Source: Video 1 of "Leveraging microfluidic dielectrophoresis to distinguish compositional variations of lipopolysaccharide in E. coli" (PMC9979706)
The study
The authors use microfluidic electrokinetics, including three-dimensional insulator-based dielectrophoresis (3DiDEP), on whole E. coli K-12 cells that differ in the lipopolysaccharide (LPS) of their outer membrane.

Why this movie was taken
It shows representative 3DiDEP runs for four strains. Top left: O-antigen expressing strain (longer LPS). Top right: parental strain (full core, no O-antigen). Bottom left: ∆waaC, and bottom right: ∆waaF (both with truncated LPS core; ∆waaC is the shorter). Cells are stained with the green nucleic acid dye SYTO BC and appear white on dark in wide-field fluorescence. Red lines mark the channel outline: 500 µm wide, narrowing to 50 µm at the central constriction. A DC voltage rising at 1 V/s is applied along the channel, with the high potential on the right; the voltage is printed at the top right of each panel. The methods give one image per second. The length of the white scale bar and the meaning of the cyan arrows are not given in the text available.

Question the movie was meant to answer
How do cells of each strain move and distribute around the constriction as the voltage rises, and do the strains differ?

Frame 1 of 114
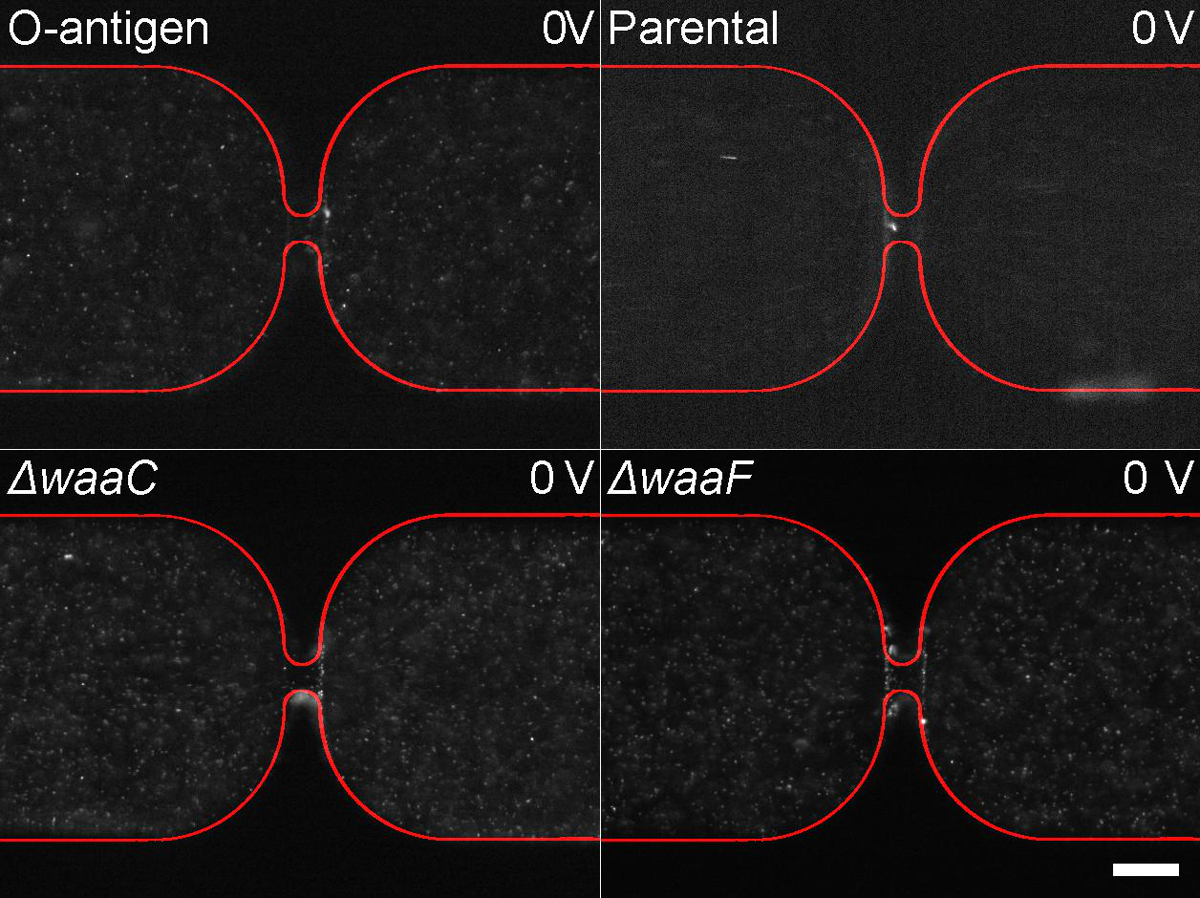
Each point of light is an E. coli K-12 cell whose nucleic acids carry SYTO BC, so the dye reports where the cells are, while the variable under test lies in the unlabelled outer membrane. LPS there carries phosphate and carboxyl groups that help make the surface negative. O-antigen extends this layer, whereas losing WaaC or WaaF, the heptosyltransferases that build the inner core, cuts it back close to lipid A. Once voltage is applied, negatively charged cells should be pulled electrophoretically toward the high-potential side, while electroosmosis along the channel walls would typically carry fluid the other way. The constriction concentrates the field, so dielectrophoresis, which depends on cell polarizability and grows with the field squared, should matter most there. The ramp asks whether LPS length shifts this balance.

At 0 V, O-antigen, ∆waaC and ∆waaF cells are scattered through both wide chambers with no field-driven band. A few bright spots already sit at the constriction edges, probably adhered cells or aggregates, and should not be counted as trapping. The parental chamber shows few distinct cells, with faint lengthwise streaks that may be cells drifting in residual flow during the exposure; its noisier, brighter background makes comparing cell numbers between strains unsafe.

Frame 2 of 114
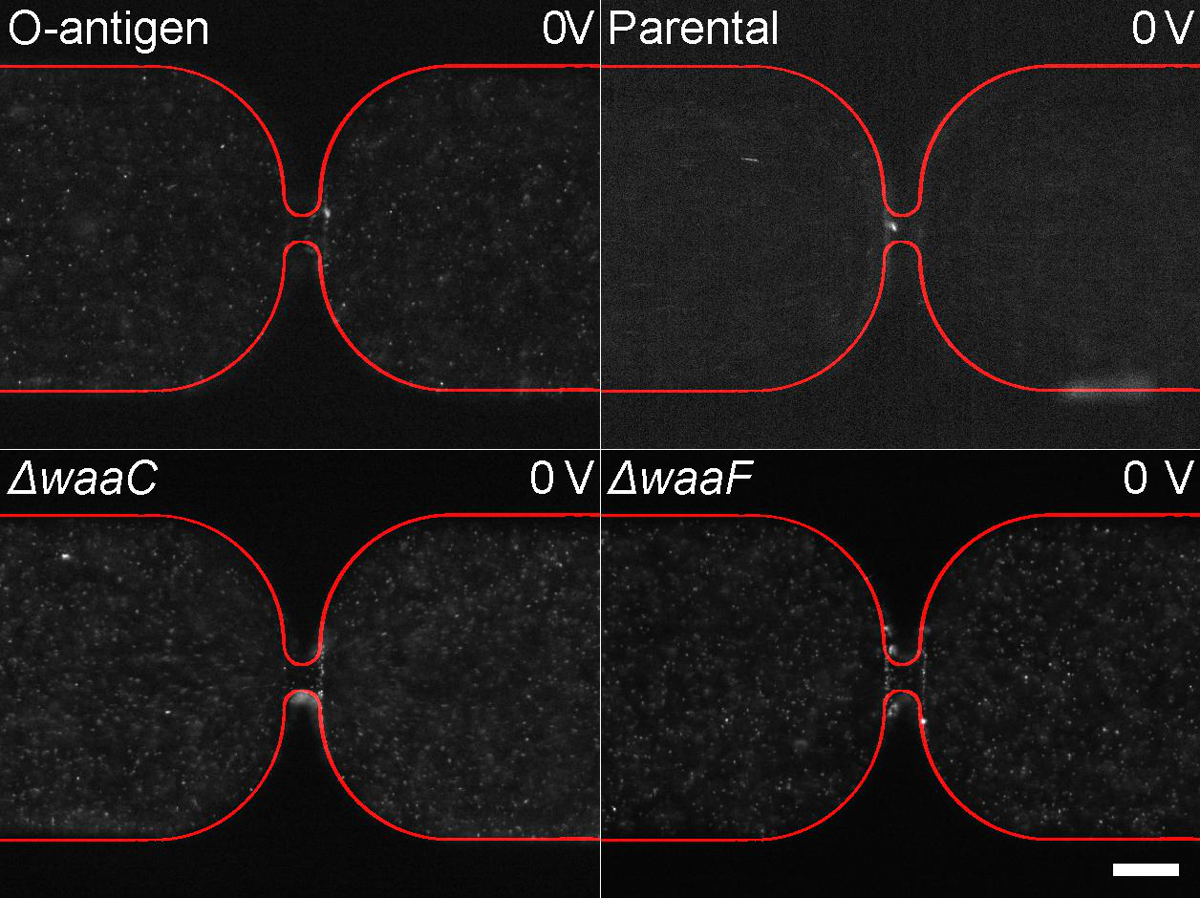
The parental cells are being carried along before any field is registered. The brightest lengthwise streak in the left chamber has advanced toward the constriction by a little more than its own length, roughly 34 µm if the frames are one second apart. That supports the earlier reading of the streaks as cells or small clumps blurred by movement during the exposure. Residual pressure-driven flow is the likeliest cause, since fainter streaks lie roughly parallel to it. Swimming can reach a similar speed in E. coli, so one track alone cannot exclude it. The drift runs toward the high-potential side, the direction expected for electrophoresis, so it must not later be credited to the field.

The ∆waaC cells are also drifting together, about 6 µm on average and in the opposite direction, away from the high-potential side, in both chambers. A whole suspension moving in step points to fluid rather than swimming. O-antigen and ∆waaF cells stay almost where they were, shifting by no more than about 2 µm. The bright spots at the constrictions have held their places, which favours adhesion over trapping.

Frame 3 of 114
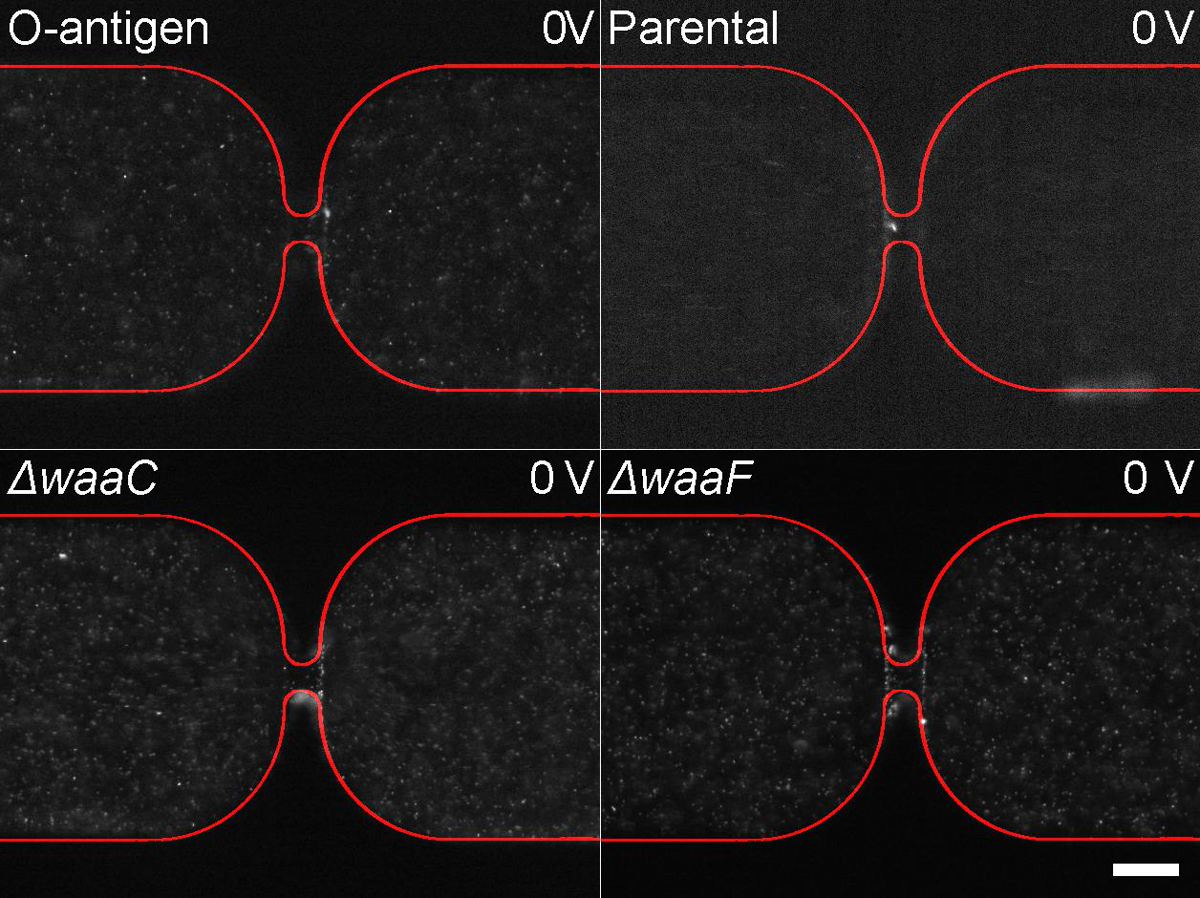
The ∆waaC suspension is being carried by pressure-driven flow, still with no voltage registered. In the left chamber a bright cell or clump near the midline has moved roughly 14 µm away from the constriction, while the brightest one, closer to the upper wall, has moved only about 4 µm the same way. The rest of the suspension shows the same gradient: cells beside the walls creep about 1–3 µm, cells near the midline move about 8–14 µm, fastest where the channel narrows, and both chambers share one direction. That is the profile expected of flow through a constricted channel, and swimming would not produce it. It runs opposite to the parental drift, so starting flow differs between runs and says nothing about LPS.

The bright parental streak has dimmed but can still be followed about 37 µm farther toward the constriction, so that cell or clump is probably leaving focus as it travels. O-antigen cells barely shift, and one that brightens in place has probably moved toward the focal plane or reoriented. ∆waaF cells remain dispersed, and the spots at all four constrictions hold their places, still consistent with adhesion.

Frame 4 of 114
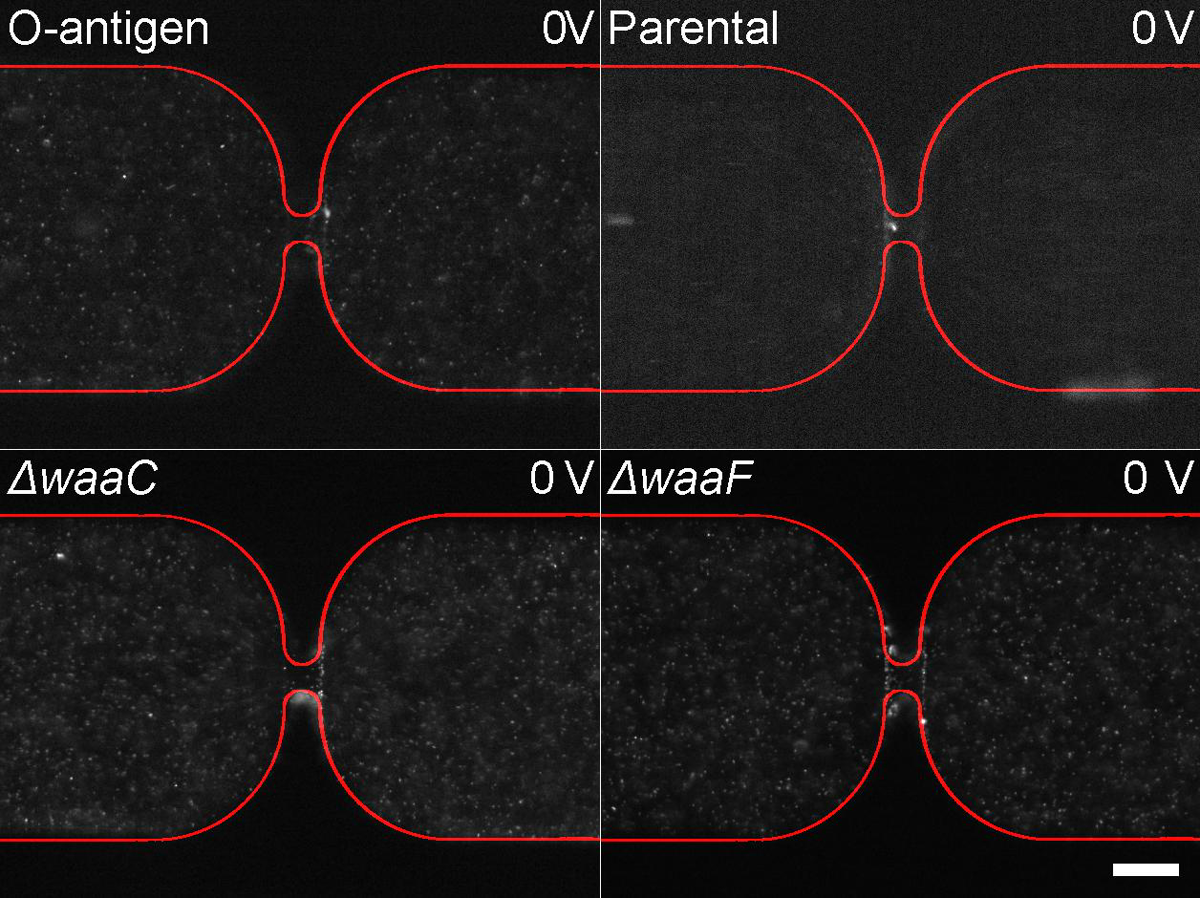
The parental suspension is still being carried by flow at 0 V. A broad, diffuse lengthwise streak about 40 µm long now lies near the midline at the far end of the left chamber, where none was distinct a frame earlier. It is much longer than one cell, so it is probably an out-of-focus cell or clump smeared during the exposure. It may have entered from upstream, which would fit the earlier drift toward the constriction, or it may have risen into focus. A single streak does not give direction, and the fainter ones cannot be matched between frames.

In the right O-antigen chamber, one bright cell has dimmed almost in place, which supports a change in focus or orientation rather than transport. The brightest ∆waaC cell has crept slightly farther from the constriction, while ∆waaF cells stay dispersed. The constriction spots have not moved, so no strain shows field-driven trapping yet.

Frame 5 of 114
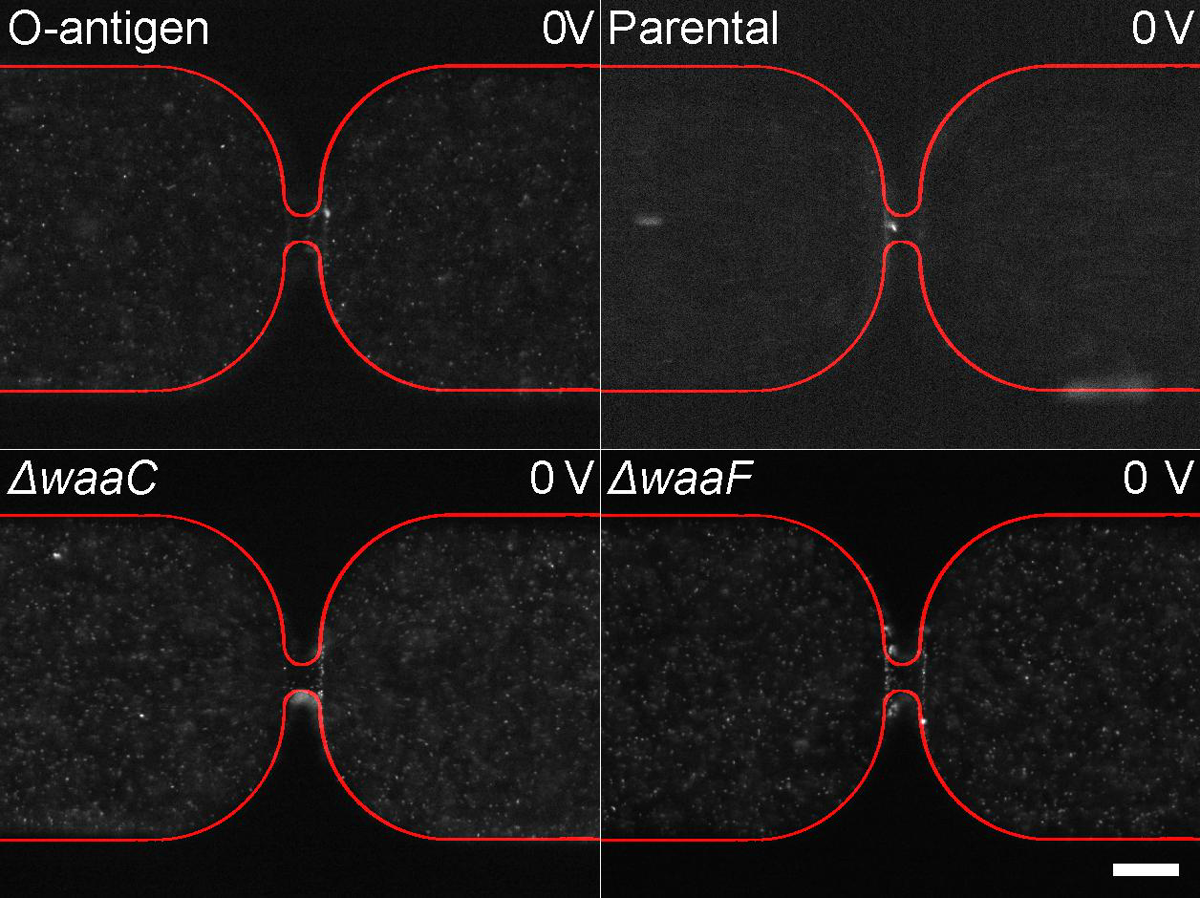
The parental suspension is still being carried toward the constriction with no voltage registered, and the direction left open in the last note is now clear. The midline streak, a cell or clump, has advanced about 46 µm, or 46 µm/s at one frame per second, while staying close to its original line. That favours entry from upstream over rising into focus. The advance is about equal to the streak's length, as expected if the particle smears while moving through an exposure that fills most of the interval.

This pace exceeds the 20–30 µm/s typical of swimming E. coli, so residual pressure flow becomes the likelier cause, though a fast swimmer is not ruled out. Any later electrokinetic motion in this run will be superimposed on that drift.

The ∆waaC cells keep drifting the opposite way at the same slow pace, averaging about 6 µm/s, so that flow is steady too. O-antigen and ∆waaF cells remain scattered with almost no transport; their brightness changes, mostly in place, suggest focus shifts. Neither chamber shows the rapid, independently directed tracks of swimming cells. The constriction spots stay fixed, consistent with adhesion.

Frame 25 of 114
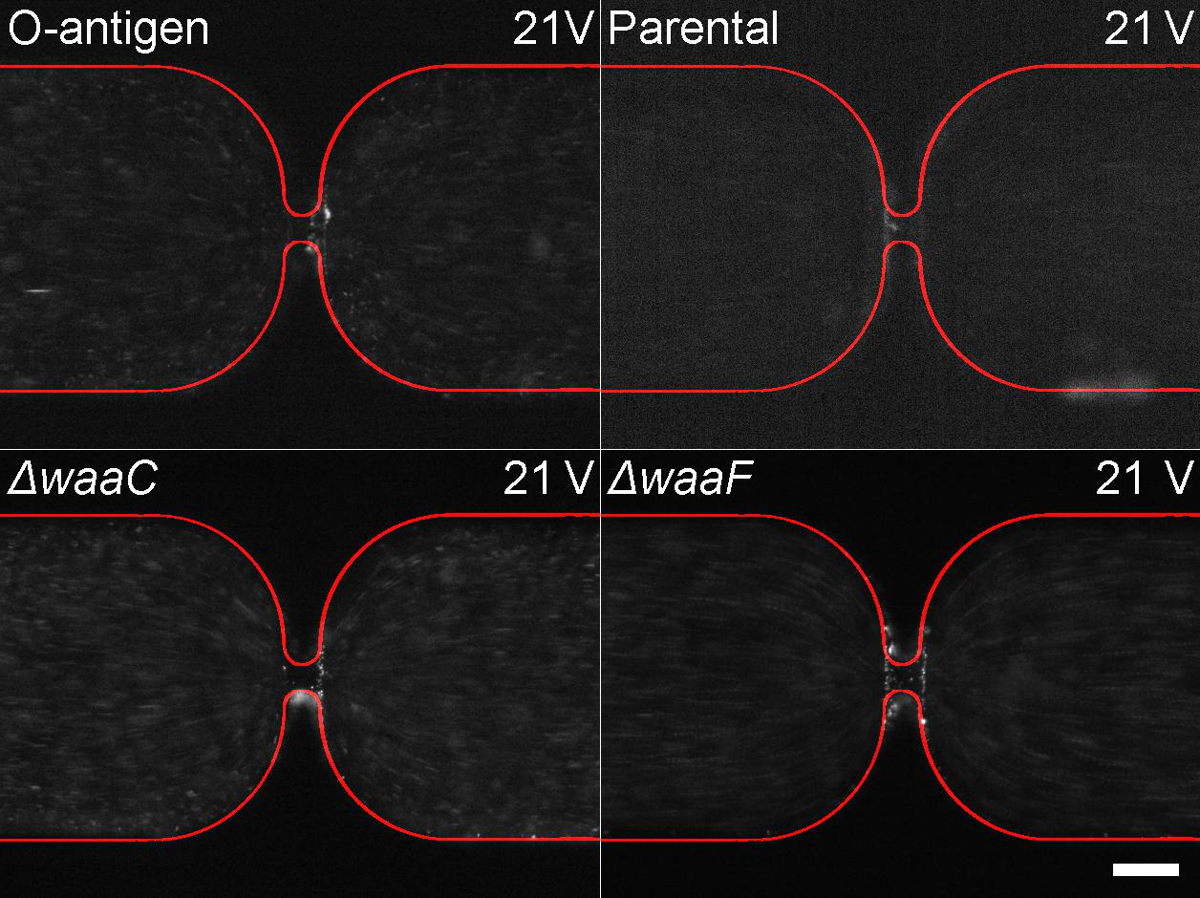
The field now drives directed transport in three strains, and it took hold abruptly. While the labels read 5–8 V, O-antigen and ∆waaF cells hardly move and ∆waaC cells keep their backward drift. Within about two seconds of 9 V, midline cells of all three strains head for the high-potential side at roughly 20–30 µm/s. Electrophoresis should scale with voltage, so the field was probably absent until then; a published linear-sweep protocol starts its ramp at 10 V (PMC3797743). The ∆waaC reversal is strong evidence that electrophoresis of the negative envelope outpulls any opposing electroosmosis.

By 21 V cells are drawn into lengthwise streaks that converge on one side of the constriction and fan out on the other. Speeds vary within a strain: one ∆waaC cell makes about 46 µm/s over 17–19 V, a diffuse O-antigen clump only about 33 µm/s, perhaps because depth differs.

The bright parental clump crosses the constriction and leaves at about 50 µm/s over 8–11 V without a clear jump, so flow still dominates it; another parental streak reaches about 80 µm/s by 16 V. The parental spot inside the throat has lost about half its signal, probably as loosely held cells are pulled off.

Away from the constriction cells keep moving, so dielectrophoresis has not stopped the stream. A little extra O-antigen signal at the high-potential edge could be early trapping or adhesion.

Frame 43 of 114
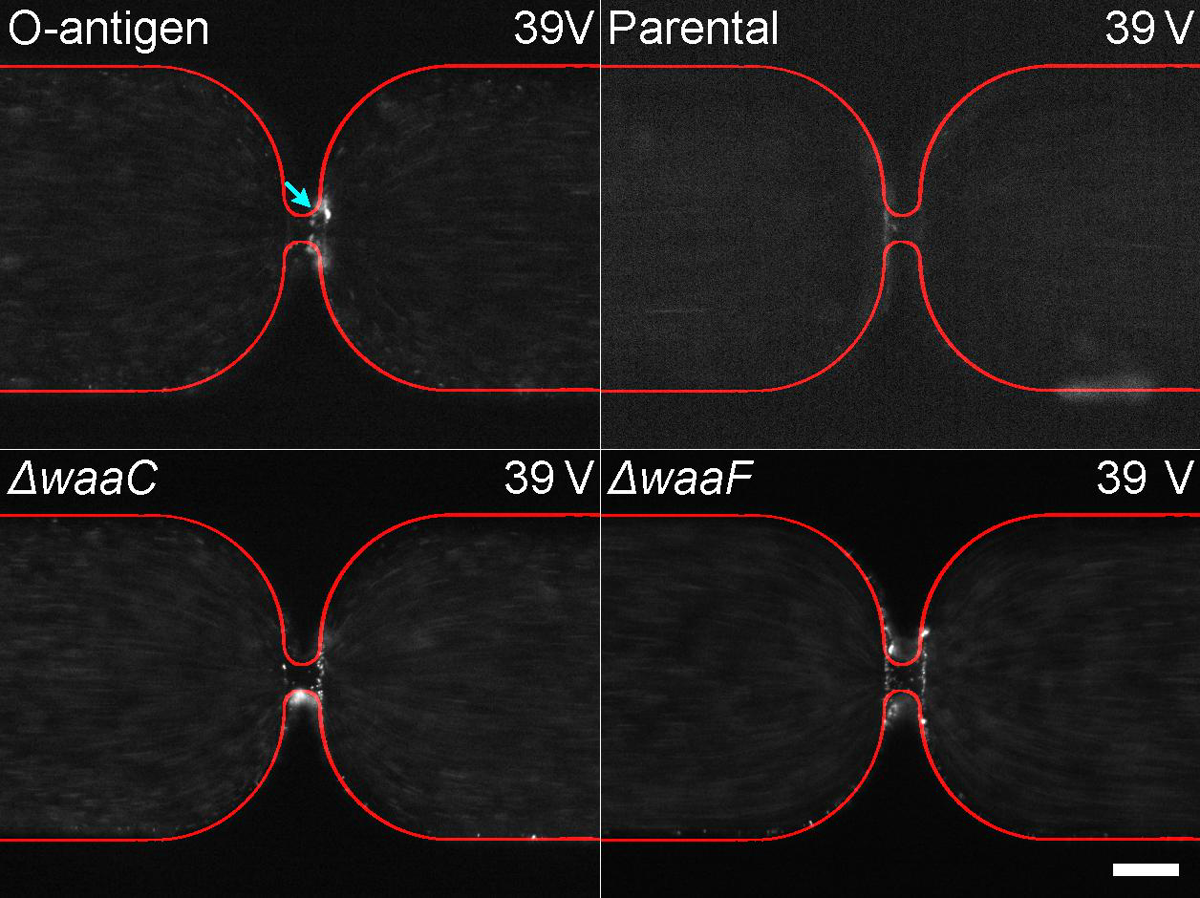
O-antigen cells are now being held at the constriction's high-potential side, the exit for cells travelling that way. An arrow has pointed at the upper exit corner since 23 V, and the signal above chamber background there has risen about fivefold since 21 V, thickening at both corners while cells in the chambers keep streaming. This favours the early-trapping reading of the last note. Capture on the exit side fits positive dielectrophoresis: the strong field pulls polarizable cells back toward the throat against their onward electrophoretic motion, as described for bacteria in similar devices (PMC3797743). Raising the voltage 1.9-fold should raise the electrophoretic pull about 1.9-fold but dielectrophoresis about 3.4-fold, so a threshold is expected. Cells sticking to those already adhered could still contribute.

∆waaF cells have also begun to collect, though on a smaller scale: spots at the exit edge brighten and one at the upper corner enlarges, covering about a third of the area gained by O-antigen cells. ∆waaC cells still pass in smeared streams with little gain at the exit, although their bright patch at the lower edge of the throat has slowly strengthened. Parental cells show no gain, but their weak signal could hide it. The O-antigen layer may therefore alter polarizability or lower the mobility that trapping must overcome; one run cannot separate these.

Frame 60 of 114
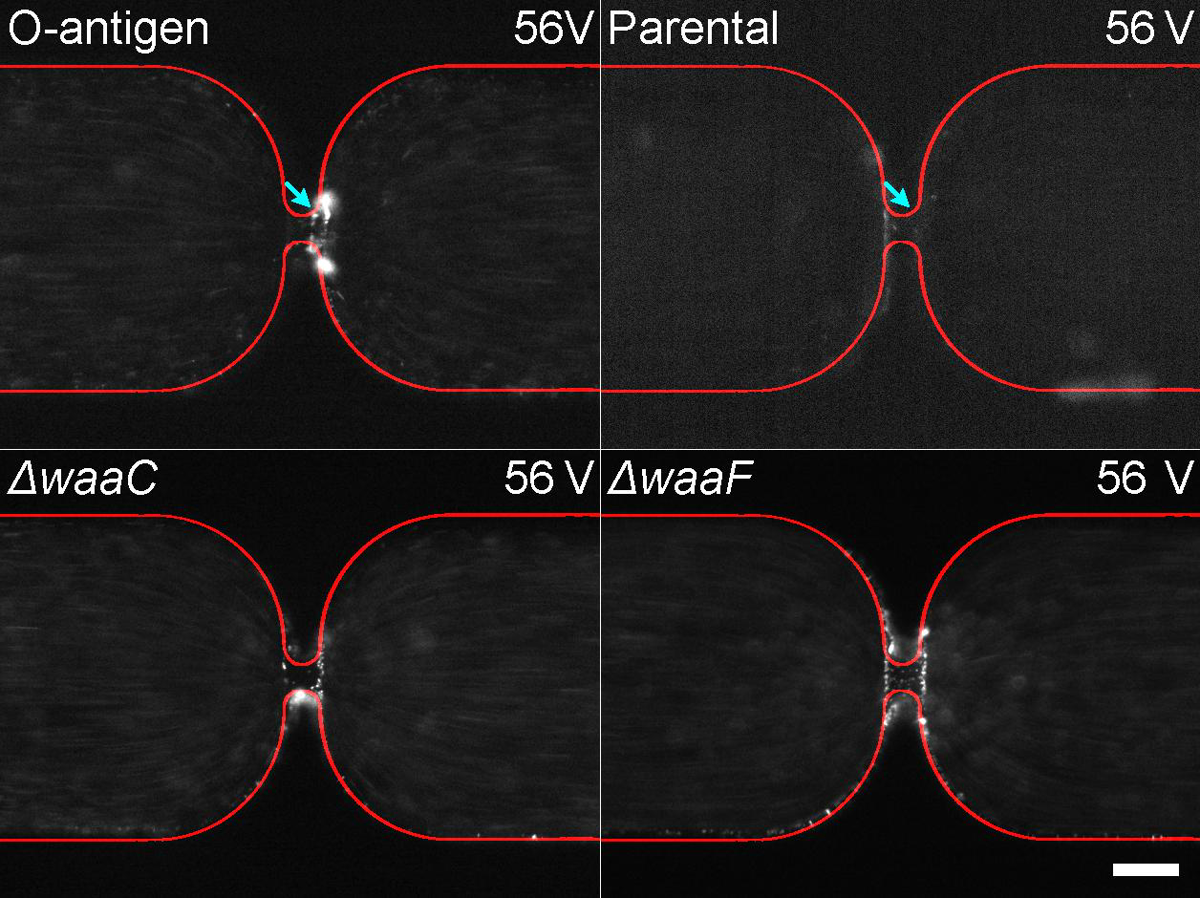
O-antigen cells are accumulating faster than they escape: between 39 and 56 V the thin deposits at both high-potential corners have become dense masses, with fainter cells bridging the exit between them. The masses hold position over the last few volts while cells elsewhere keep streaming, which strengthens the trapping reading. Voltage has risen 1.4-fold, so dielectrophoresis should have roughly doubled, and arriving cells probably pack against captured ones, whose polarization also distorts the local field. Adhesion may help hold them, and glare from the bright masses prevents counting cells.

Parental cells show no comparable mass. An arrow now marks the matching corner, perhaps where the authors judged trapping to begin, but any gain there is barely above background.

∆waaC spots are essentially unchanged. ∆waaF has gained a few spots at the constriction edges and diffuse, rounded patches beyond the exit, probably out-of-focus cells, perhaps moving more slowly; no dense trap has formed. The O-antigen strain therefore still traps most clearly at this voltage.

